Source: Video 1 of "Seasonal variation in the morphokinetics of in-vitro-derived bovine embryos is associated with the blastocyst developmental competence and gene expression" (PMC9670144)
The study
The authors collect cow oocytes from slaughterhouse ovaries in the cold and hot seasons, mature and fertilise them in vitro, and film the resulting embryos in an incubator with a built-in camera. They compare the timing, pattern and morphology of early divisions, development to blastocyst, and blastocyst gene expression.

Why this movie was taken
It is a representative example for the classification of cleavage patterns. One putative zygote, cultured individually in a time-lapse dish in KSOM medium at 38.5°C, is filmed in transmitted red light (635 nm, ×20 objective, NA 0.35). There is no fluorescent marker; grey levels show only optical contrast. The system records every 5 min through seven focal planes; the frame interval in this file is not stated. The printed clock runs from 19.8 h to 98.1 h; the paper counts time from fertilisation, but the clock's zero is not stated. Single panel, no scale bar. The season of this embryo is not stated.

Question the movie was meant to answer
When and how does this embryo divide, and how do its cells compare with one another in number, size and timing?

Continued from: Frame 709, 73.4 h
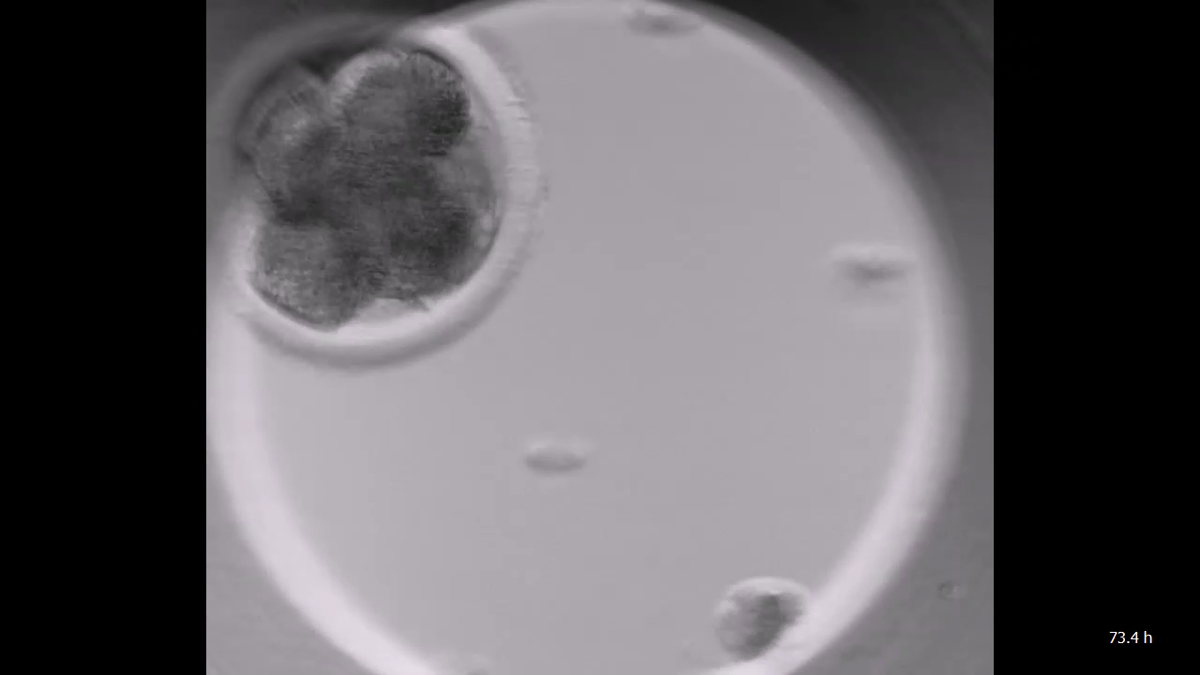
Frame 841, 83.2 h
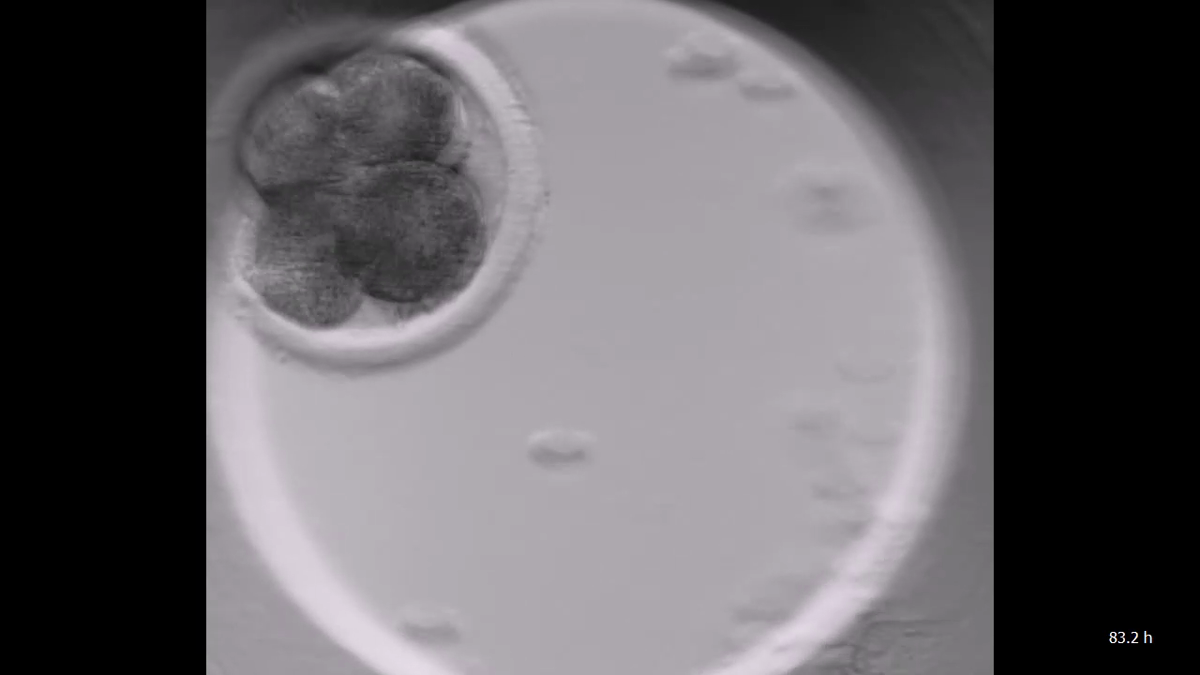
The embryo adds no clear cleavage in these ten hours. Its dark right-hand blastomere instead rounds up slowly from the lower mass. The small clear bodies at the edge there are gone by 75.0 h, making fragmentation less likely. From about 78 h that cell's boundaries with the uppermost and lower-left cells sharpen, probably through higher cortical tension, weaker adhesion or cell sliding. Cytokinesis would not normally take hours. A pale, organelle-poor lobe becomes outlined in the notch between it and the uppermost cell from about 81 h, perhaps the clear cap of a blastomere mostly hidden behind them.

By 83.2 h four large blastomeres dominate the view. The right-hand cell is about 0.49 of the original egg's diameter, which as a sphere would be about 0.12 of its volume. That is what an equal eighth should be, so the cell fits three complete halvings, with other cells hidden behind the four in view. Flattening along the line of sight limits the estimate, but it gives no reason to propose unequal division or a skipped round.

The slow remodelling suggests living cells. The pause now exceeds 35 hours, still within the 41.5 ± 5.9 h fourth cycle reported for bovine embryos that reach blastocyst (PMC3348877), so arrest is possible but not favoured.

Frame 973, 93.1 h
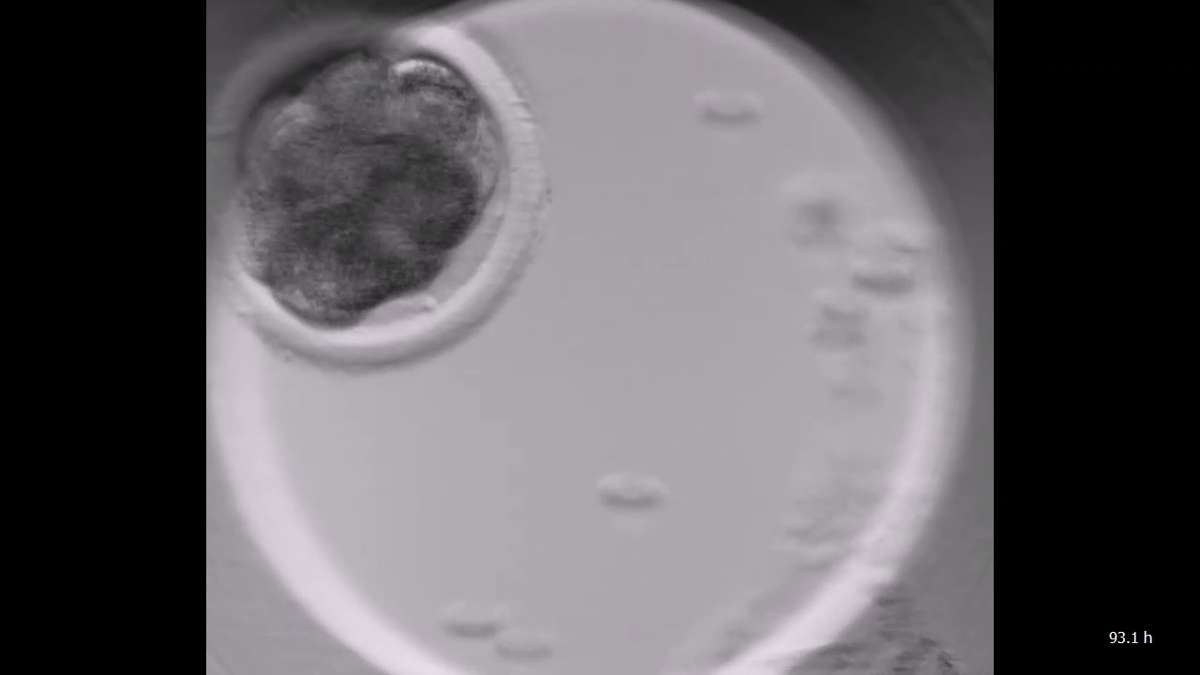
The embryo resumes cleavage after a visible pause of about 41 hours, so it was not permanently arrested. Until 88.3 h the four large blastomeres keep their places. The lower-left cell changes first: by 88.8-88.9 h its outline is replaced by smaller parts that fill the notch beside it. The large right-hand cell stays single until 89.7 h, then splits within about 0.15 h into two lobes with an open cleft between them at 89.8-90.0 h. The uppermost cell follows much later, a new cleft separating two rounded lobes by 92.2 h. The round is therefore spread over at least three hours. Other cells may have divided unseen, and overlap prevents a count.

The length fits the 41.5 ± 5.9 h fourth cycle of bovine embryos that reach blastocyst (PMC3348877), the stage when major genome activation occurs in other embryos, but transcription isn't shown here.

The clear lobe between the uppermost and right-hand cells brightens and bulges outward at 88.3-89.7 h, before that right-hand division, then persists along the upper-right margin, probably as organelles are drawn inward in a neighbouring cell. By 93.1 h the lower cells' boundaries are blurred and the lower-right surface has left the zona, but the upper cleft is sharp, so overlap of small cells is likelier than general compaction. A small body in the perivitelline space there may be a fragment or polar body.

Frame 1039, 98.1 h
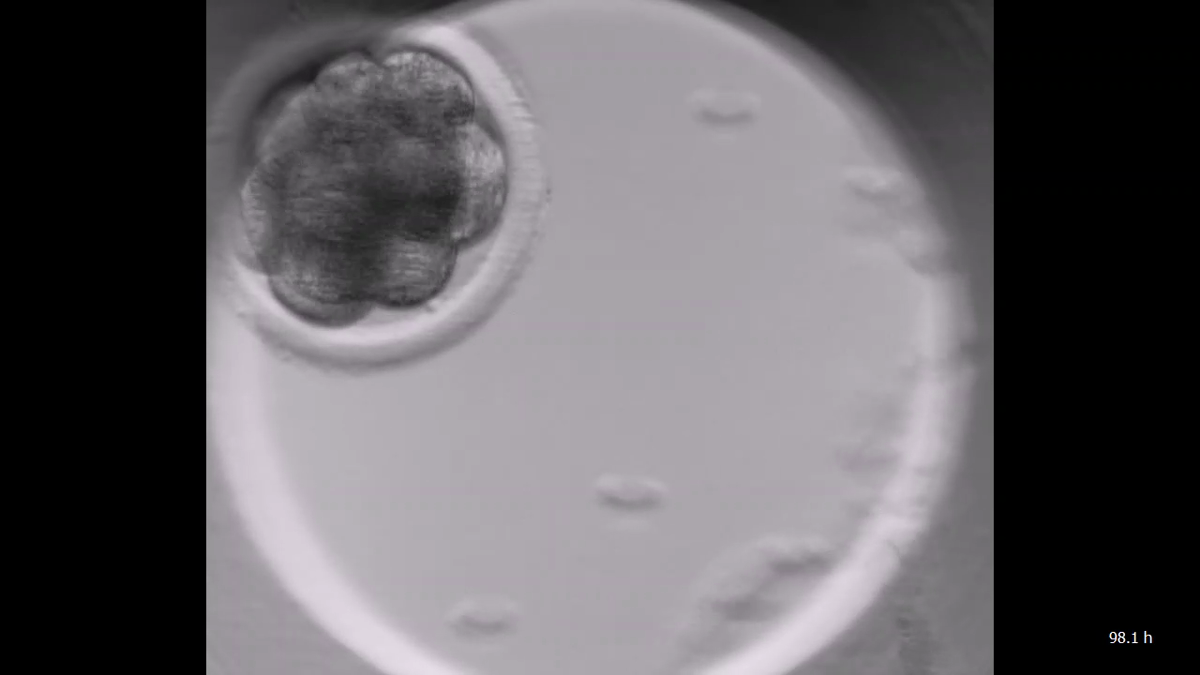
The embryo now resolves into many smaller, rounded blastomeres, so the smooth lower outline at 93.1 h was not the start of stable compaction. In other bovine IVF embryos morulae appear at about 101 to 113 h (PMC3348877, PMC9604948), so its absence here is not yet a delay. Between 93.1 and 94.8 h a clear-capped cell bulges from the right flank and the lower-right cell rounds up, with clefts deepening on both sides of it. This probably reflects cells restoring cortical tension and spreading apart after the 88-92 h divisions, though late divisions could contribute. By 98.1 h about seven lobes ring the margin, each narrower than the earlier large blastomeres, which strengthens the case for real cleavage. Buried cells should raise the total, perhaps into the 8- to 16-cell range, but no exact count is possible.

The lobes' exposed widths range about 1.6-fold, but overlap hides part of each cell, so true size differences can't be judged. They also differ in contents: the right-hand cell keeps its clear cap, while dark organelles and lipid concentrate toward the embryo's centre. That could reflect early inward-outward polarity, or simply thicker cell overlap there. The movie ends without a cavity, so blastocyst potential remains untested.

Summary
The early bovine embryo divides stored egg cytoplasm inside the zona without appreciable growth, using actomyosin furrows to partition it and adhesion plus cortical tension to arrange the cells. The putative zygote stayed round until 28.0 h, flattened at 28.1 h, then furrowed from opposite sides into two lobes by 28.4 h. One daughter divided at 37.2-37.4 h and the other at 38.0-38.3 h, giving four cells. A third round was staggered from 45.8 to 47.6 h, leaving at least five visible cells by 48.2 h. Visible cleavage then paused for about 41 hours while blastomeres flattened together, slid over one another, rounded up and moved their organelles. Other bovine embryos that reach blastocyst spend 41.5 ± 5.9 h in such a fourth cycle (PMC3348877), around major genome activation; the length fits, but transcription isn't shown here. Visible cells then divided at about 88.8, 89.8 and 92.2 h. By 98.1 h about seven smaller cells ringed the margin, with others probably hidden. Neither stable compaction nor a blastocoel was seen, and fertilisation was never directly confirmed.

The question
The movie answers this well for the first two rounds. The first division is two-way, at 28.3-28.4 h, with no direct splitting into three or more. The daughters' projected areas differ about 1.3-fold, against about 2.6-fold in the paper's unequal example, and tilt could explain part of this, so exact equality is unsettled. The second round is nearly synchronous: three cells last under an hour, against about seven hours before the next visible change in the paper's asynchronous example. The first three rounds are close to the 29.0, 38.7 and 51.0 h medians for synchronous bovine embryos (PMC9604948), the third somewhat early. Later rounds spread out, over about 2 h in the third and at least 3 h in the fourth, and dark, overlapping cells prevent exact counts. The large cell at 83.2 h, about half the egg's diameter, is the size of an equal eighth, so it gives no sign of unequal division or a skipped round. Sizes at 98.1 h can't be judged because cells overlap. Times are clock times, since its zero is unstated.

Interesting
1. Clear caps formed, filled and reappeared, most notably at 28.4, 48-59 and 88-98 h, and at the second division each furrow left the cap mainly with one daughter. This may reflect cytoskeletal sorting of lipid and organelles. The redistribution is fairly certain, but refilling at 64-72 h without visible division weakens a strict mitotic link. Live lipid, mitochondrial and chromatin dyes, with mild cytoskeletal inhibition, would test it.

2. Blastomeres flattened together after 56 h, then two slid into overlap and the rest rounded up by 67.9 h. Adhesion or cortical tension may fluctuate before compaction. The shape change is clear, its cause is not. E-cadherin and myosin reporters imaged in three dimensions could separate these from cell sliding.

3. Cleavage resumed after about 41 hours, roughly 16 hours after apparent dish handling near 72.9 h, and the visible cells restarted at least three hours apart. The typical length favours the normal long fourth cycle over a handling effect, and the spread suggests that cells leave it individually. I am moderately confident in the pause, but hidden divisions are possible. Nuclear imaging, nascent-RNA labelling and undisturbed sibling embryos would test this.

